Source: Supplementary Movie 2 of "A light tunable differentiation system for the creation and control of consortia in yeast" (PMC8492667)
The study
The authors engineer budding yeast (S. cerevisiae) in which blue light, through the optogenetic transcription factor EL222, is meant to switch on Cre recombinase and so rewire the genome of a cell. They test such strains in liquid culture and under the microscope.

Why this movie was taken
It is part of the characterization of the strain GAuDi02, in which recombination is designed to turn on the transcription factor ATAF1, which drives a variant of the cell-cycle inhibitor FAR1 together with mScarlet-I, the intended marker of differentiation. Live cells are in a microfluidic plate, with 800 ms blue-light pulses starting at t=0. Single panel, merge of brightfield (grey), mCerulean (cyan, CFP channel), mNeonGreen (yellow, YFP channel) and mScarlet-I (magenta, rhodamine channel); overlapping bright colours can look white. What mCerulean and mNeonGreen each report in this strain is not stated in the text available. Images are cropped. The printed clock (hours:minutes) runs from 00:00 to 14:54, one frame every 6 min. No scale bar.

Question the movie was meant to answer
What happens, if anything, to the fluorescence and to the growth and division of these cells during light stimulation?

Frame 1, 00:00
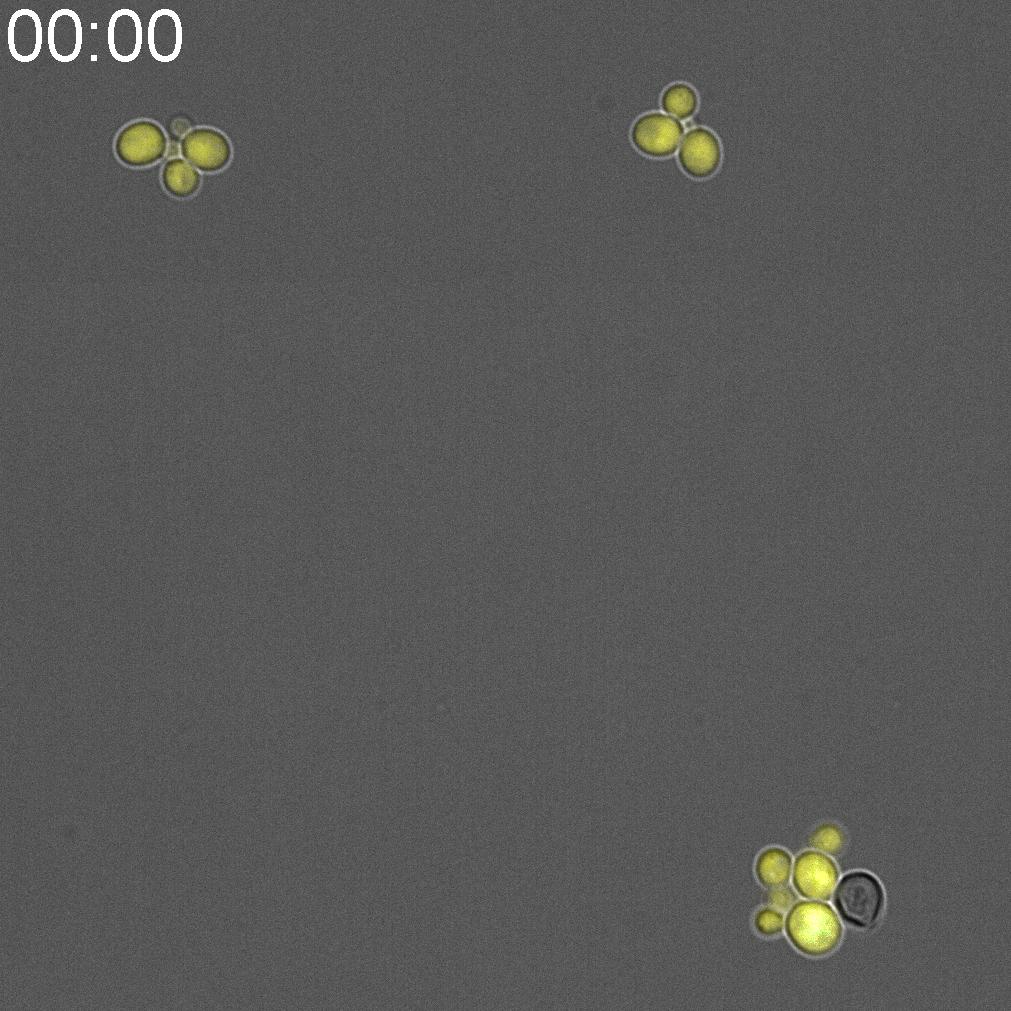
These budding yeast carry a light-to-genome relay that is only now being triggered. In general, blue light makes EL222 dimerise, bind its promoter and activate transcription, then it relaxes within about a minute in darkness. Here it should drive Cre, which cuts and rejoins DNA at lox sites, so a brief signal can become a permanent, heritable change. In GAuDi02 that change should turn on ATAF1, a plant transcription factor, which then drives mScarlet-I and a FAR1 variant. Native Far1 blocks G1 cyclin–Cdk1 at Start; if the variant does too, a switched cell should stop budding but could keep growing in size. Because transcription, recombination, translation and fluorophore maturation must follow in turn, any response should lag the light, and cells may switch at different times.

At the first pulse the cells look undifferentiated in the intended marker: the living cells carry mNeonGreen, at differing levels, and none shows detectable mScarlet-I. Most also lack mCerulean, but the largest and brightest cell already gives a clear signal in its channel and its upper neighbour a faint one. That could be early mCerulean or spill-over from their strong mNeonGreen. Three small clusters of cells of mixed sizes, with small, dim bud-like bodies between larger cells, suggest recent, unsynchronised division. One shrunken, granular cell in the largest cluster lacks fluorescence and is probably dead, already so before stimulation. Whether mNeonGreen marks the unrecombined state is an open question.

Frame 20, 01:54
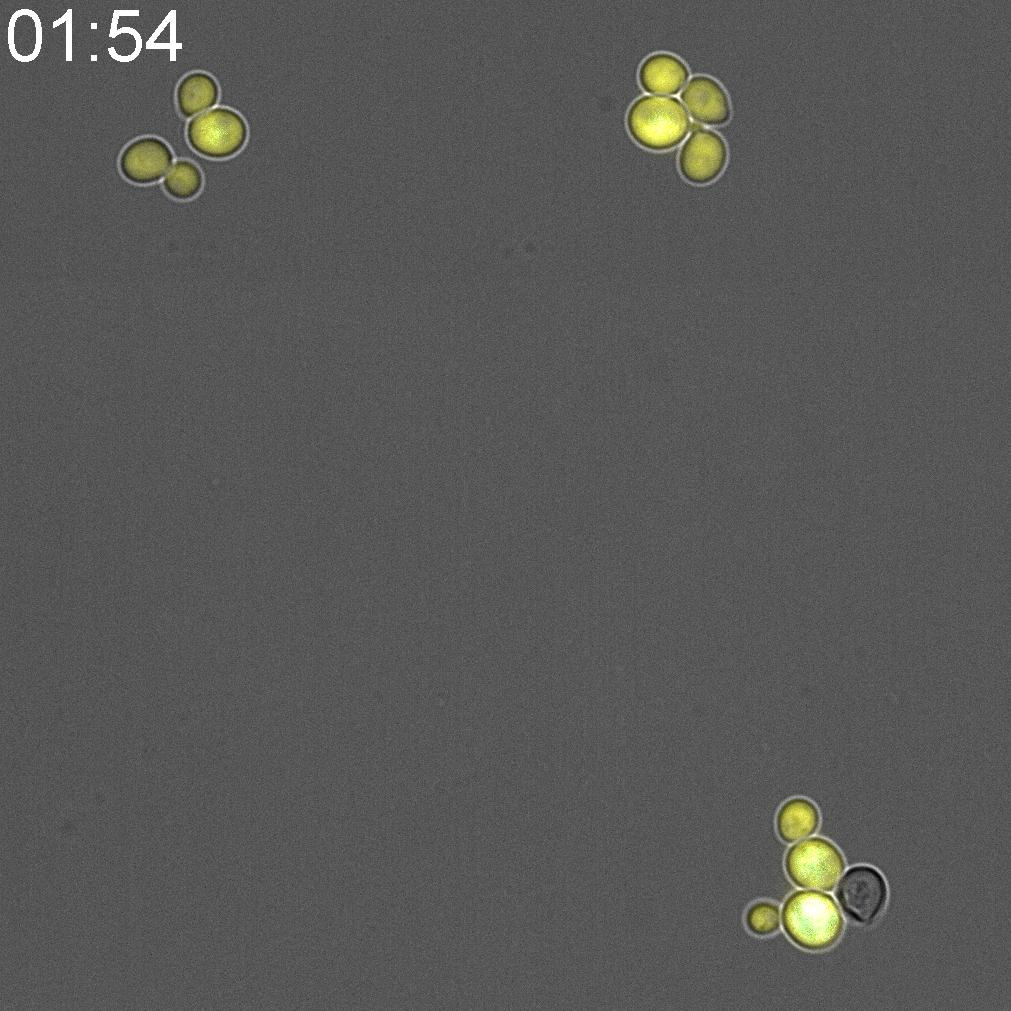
Over nearly two hours of pulses the relay has begun to show in some cells, while budding continues in others. In both smaller clusters the tiny bodies wedged between mothers have grown into substantial buds, one of them now nearly a full-sized cell. One mother whose small neighbour leaves shows a fresh bud by about 01:06, and just before 01:54 another tiny dim body, probably a bud, begins to appear between three cells of the other small cluster. These cells are therefore still passing Start. Small cells have also left the clusters, probably daughters carried off by flow, so counting attached cells underestimates division.

The two largest cells of the biggest cluster behave differently. Signal in the mCerulean channel, present in the larger of them from the start, climbs steadily in both; mNeonGreen stays very high, and both enlarge. Neither starts a clear new bud, but this is too short to call arrest. A large cell in each of the other clusters also brightens in mNeonGreen. No distinct mScarlet-I signal is visible. The high mNeonGreen argues against light promptly shutting it off; it may be light-responsive, but stable protein would also persist after recombination.

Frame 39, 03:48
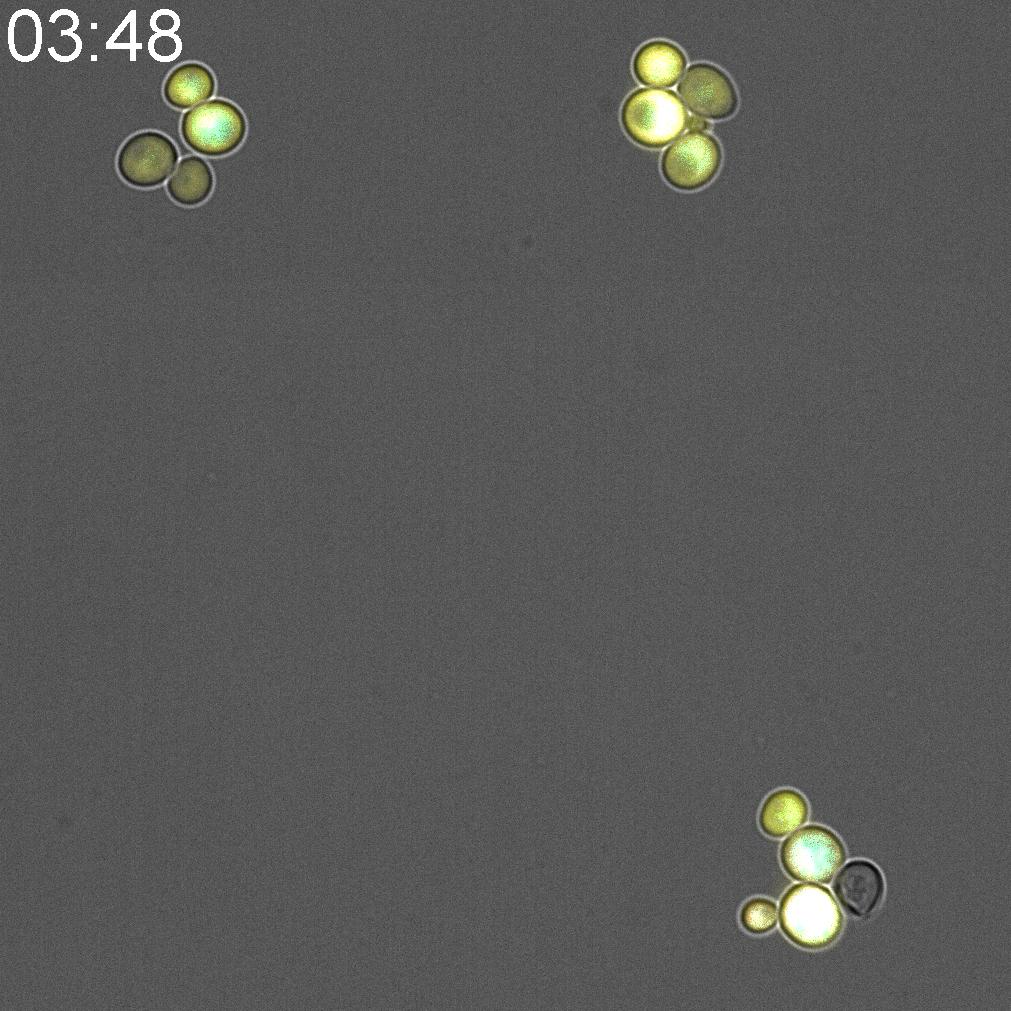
Budding nearly stops while cell growth continues. One last bud, the tiny body that emerged between three cells of a small cluster around 01:54, fills out for some minutes and then stays tiny; no other new daughter appears. Meanwhile the living cells gain roughly 25–85% in estimated volume. A block at Start would give this pattern, because Far1-type inhibition stops bud initiation but not biosynthesis. The stalled bud is harder to explain that way, since its mother had already passed Start. Most cells stop before any visible mScarlet-I, so undetected FAR1, slow cycling or stress remain alternatives.

Reporter fates now diverge. Several cells accumulate mNeonGreen and mCerulean. In the largest cluster one cell saturates, while its neighbour shifts toward mCerulean dominance. Three growing cells instead dim in mNeonGreen: a mother, the bud she made near 01:06, and the former bud of the other small cluster. Their dimming roughly matches the dilution their own growth would cause, so synthesis has probably fallen and the protein need not be destroyed. mNeonGreen is therefore not simply induced in all illuminated cells.

Differentiation has begun in the smallest cell, attached to the largest one: it gains mScarlet-I together with mCerulean from about 02:18. The mCerulean-rich cell follows weakly by about 03:30. The switch can therefore complete within about two and a half hours of first light.

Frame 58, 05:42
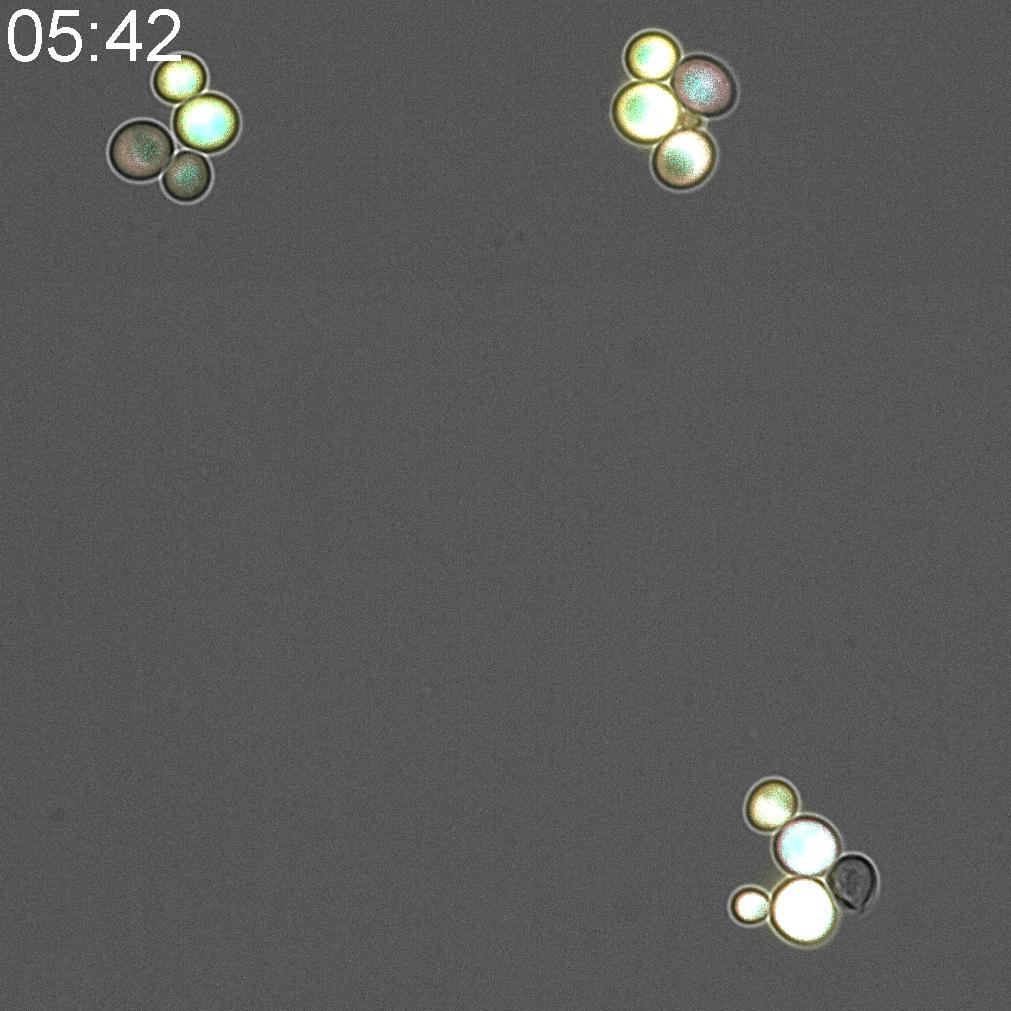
Differentiation now spreads through all three clusters: mScarlet-I, already present in the smallest cell, builds in bright mNeonGreen-rich cells as well as in those that had dimmed, implying that ATAF1 is active in both. The mCerulean-rich cell of the largest cluster gains it throughout, the lowest cell of the wedged-body cluster from about 04:00, and the dim former bud beside it from about 04:20. The dim mother follows weakly from about 05:10, and her attached partner about half an hour later. In the largest cluster the outer cell warms from about 05:30. mCerulean usually rises before or with mScarlet-I. Loss of mNeonGreen is therefore not a prerequisite for switching.

Living cells keep enlarging, by roughly 15–50% in estimated volume, without a clear new bud, and the wedged tiny body hardly grows. This strengthens the case for a division block. Many cells stopped budding before their mScarlet-I was visible, probably because FAR1 acts at low levels while mScarlet-I must mature and accumulate. Light stress looks a weaker explanation: in the study's movie of the original strain, induced with the same 800 ms pulses, cells recolour yet keep dividing. That strain is not a FAR1-free GAuDi02, so the comparison is suggestive only.

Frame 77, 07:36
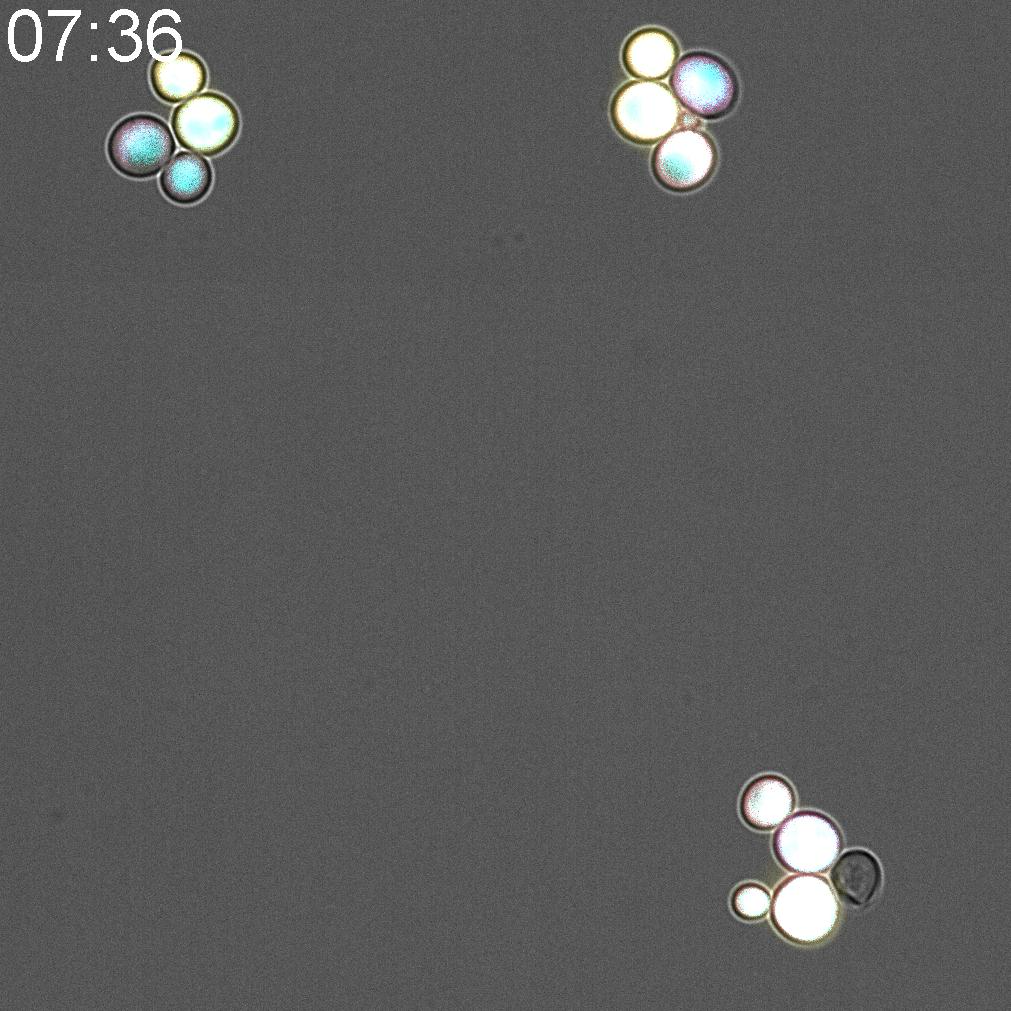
Differentiation is now deepening in cells that have already stopped dividing: mScarlet-I and mCerulean build up together, as expected if ATAF1 keeps working and no daughters dilute its products. In the wedged-body cluster, the former bud turns from dull pinkish to a strong mScarlet-I and mCerulean mix. In the attached dim pair both reporters climb steadily from the start of this interval, mCerulean at nearly the same pace in mother and daughter. The mother gains the clearer mScarlet-I rim, while the daughter's is weaker, so the two reporters are not locked in a fixed ratio.

The mNeonGreen-rich cells whiten. The outer cell of the largest cluster gains a strong pink edge, and both the largest cell and the smaller of the two mNeonGreen-rich cells beside the dim pair turn faintly warm at the edge from about 06:30. They are adding the other reporters to persistent mNeonGreen, though saturation hides the proportions.

No new bud appears, and growth is slowing: most cells add only about 5–25% in estimated volume. Continued reporter accumulation argues against general metabolic shutdown, but not against milder stress. The wedged body turns pinkish without growing, so it may be a stalled living bud, unless neighbouring glow contributes.

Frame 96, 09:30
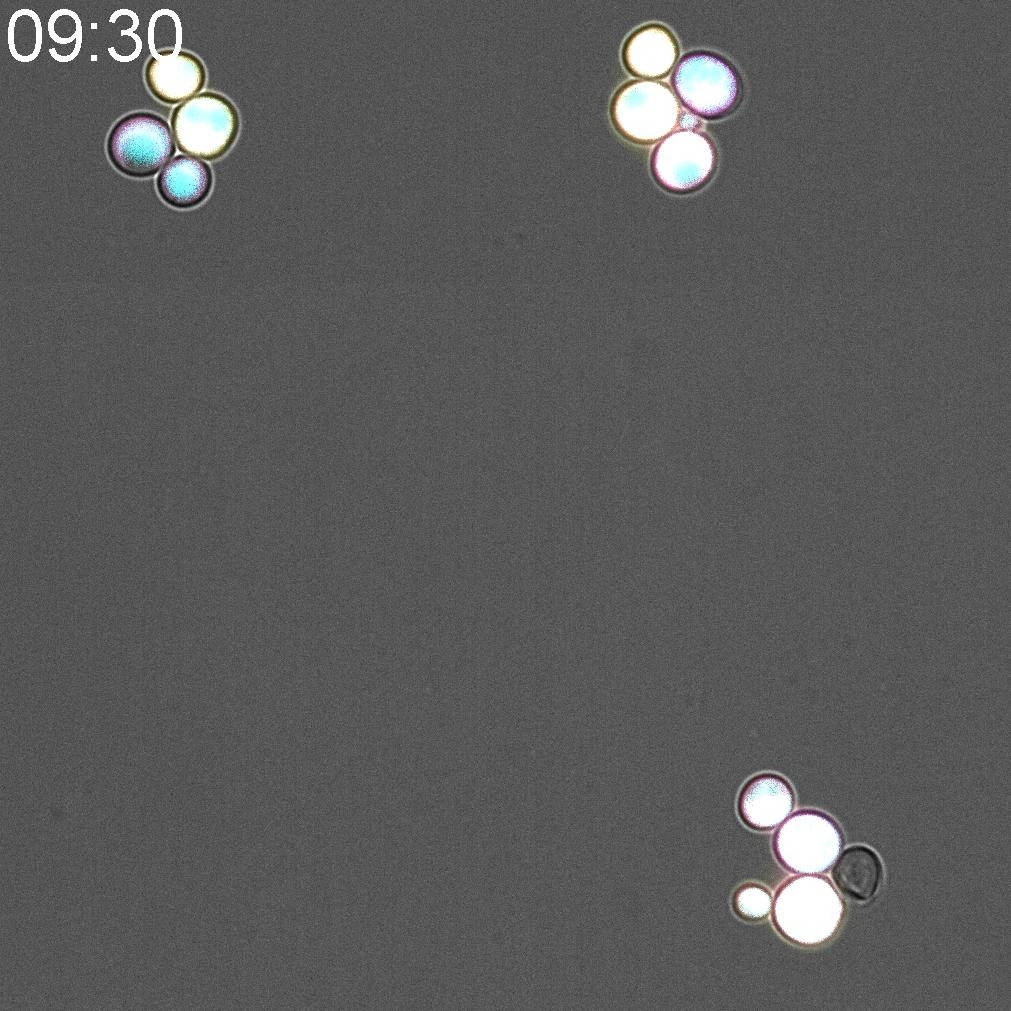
The arrested cells are still making reporter protein but not daughters, so the switched state looks sustained rather than a passing pulse. In the attached dim pair, mCerulean rises gradually and both cells strengthen their mScarlet-I edges. The daughter's edge remains weaker than her mother's, perhaps because she expresses ATAF1 less strongly or simply makes less protein; a long delay in switching is not needed to explain it. The former bud in the wedged-body cluster and the mCerulean-rich cell of the largest cluster also deepen at their mScarlet-I rims, while their saturated centres hide further gain.

The two upper cells beside the dim pair still have mNeonGreen-dominated edges. The smaller keeps a faint warm edge, a sign of modest mScarlet-I, whereas the larger has none that can be separated from its mCerulean. Neither has budded for hours. Either little FAR1 is enough to hold them, or something not specific to differentiation contributes.

Growth is slow but not finished: most cells widen by a few per cent, the upper two and the dim daughter by about 5–6%. The wedged body gains some mCerulean-like signal but scarcely grows, again favouring a stalled living bud, although neighbouring glow remains possible.

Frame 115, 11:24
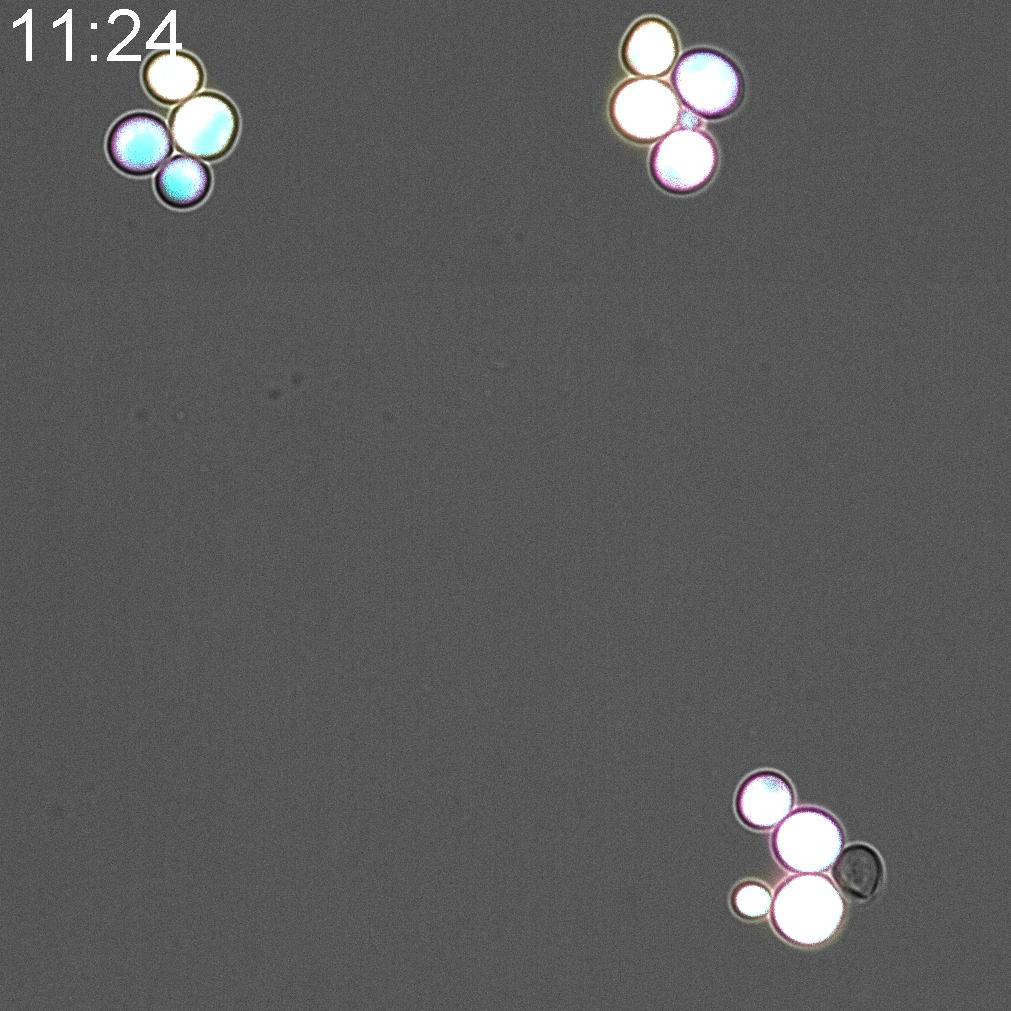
The switched state keeps building in cells that still make no daughters: no new bud appears and most cells hardly grow. In the dim pair, the larger partner gains mCerulean and mScarlet-I gradually throughout, although it has stopped enlarging and begins to shrink very slightly. The smaller follows with a stronger mScarlet-I edge. In the largest cluster, the outer cell's mScarlet-I rim becomes still more distinct and the biggest, mNeonGreen-rich cell's edge turns pinker. ATAF1 is therefore probably active there too, despite persistent mNeonGreen. Of the two mNeonGreen-rich cells beside the dim pair, the smaller keeps its faint warm edge without strengthening it. The larger shows no mScarlet-I that can be separated from its mCerulean and, unlike most cells, keeps enlarging, so its state remains unresolved.

One mNeonGreen-rich cell in the wedged-body cluster changes from round to egg-shaped, extending away from its neighbour from about 09:48 without forming a bud neck. Its edge is warm, so it has probably switched too. This suggests locally polarised growth during arrest. Native Far1 also guides polarity in mating cells, but whether this variant can is unknown; a bud hidden out of focus or a tilted cell could look similar. The wedged body still barely grows.

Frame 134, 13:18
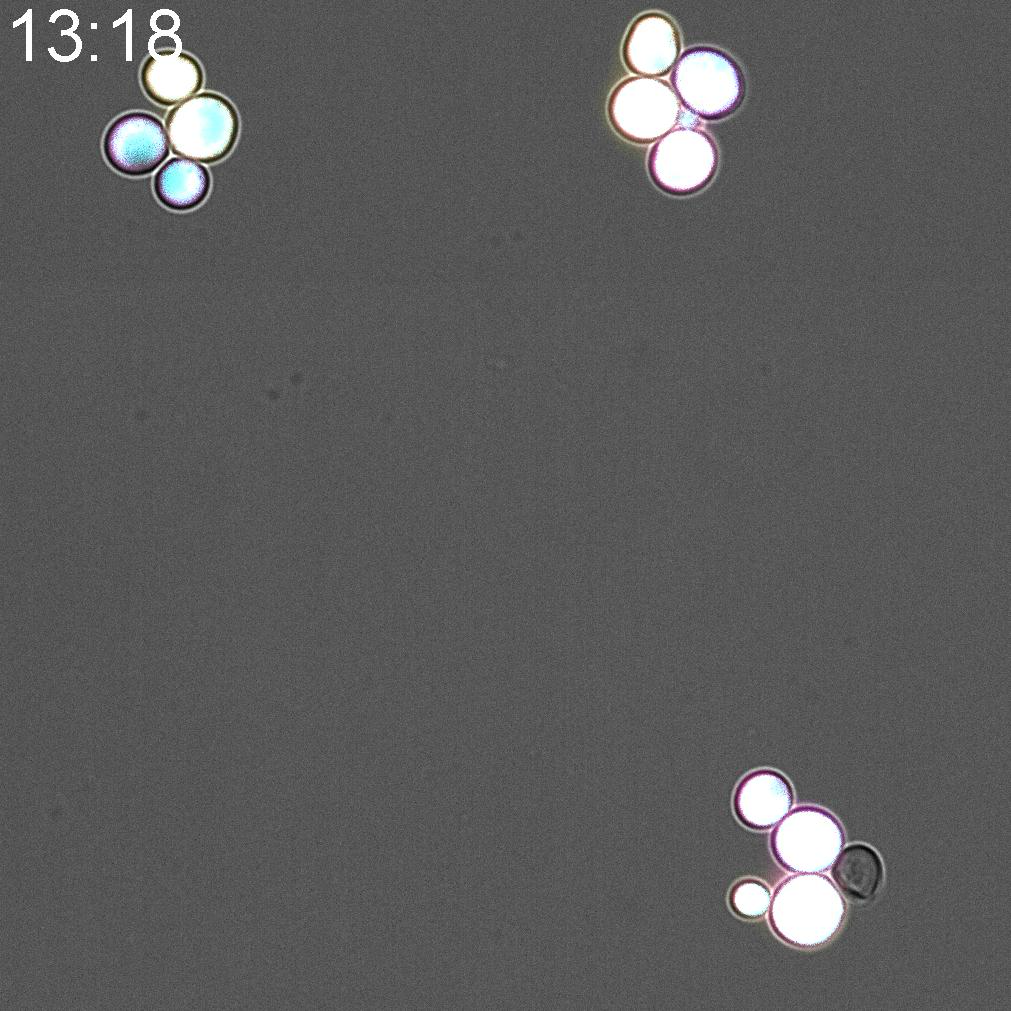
The arrest holds for almost two more hours: no living cell forms a recognisable bud and most sizes stay nearly flat, while the mScarlet-I-positive cells keep their rims. Reporter gain now ends in the dim pair, whose signal is the least saturated and so the easiest to follow. The smaller partner rises slightly until about 12:30 and then holds level. The larger partner peaks near 12:00 and then drifts down in both mCerulean and mScarlet-I. In the larger cell, loss has therefore begun to outrun synthesis, or protein is being redistributed within the cell; the movie cannot separate these.

The egg-shaped cell lengthens slightly more at its free end, still with no neck. That favours slow polarised growth over a bud and makes a brief tilt less likely, though slow tilting remains possible.

In the larger mNeonGreen-rich cell beside the dim pair, a zone where mCerulean dominates shifts position repeatedly. A moving vacuole that excludes cytosolic protein is a plausible guess, so these shifts should not be read as switching. That cell still widens slightly and lacks separable mScarlet-I, leaving the cause of its arrest unresolved; its upper neighbour retains a faint warm edge.

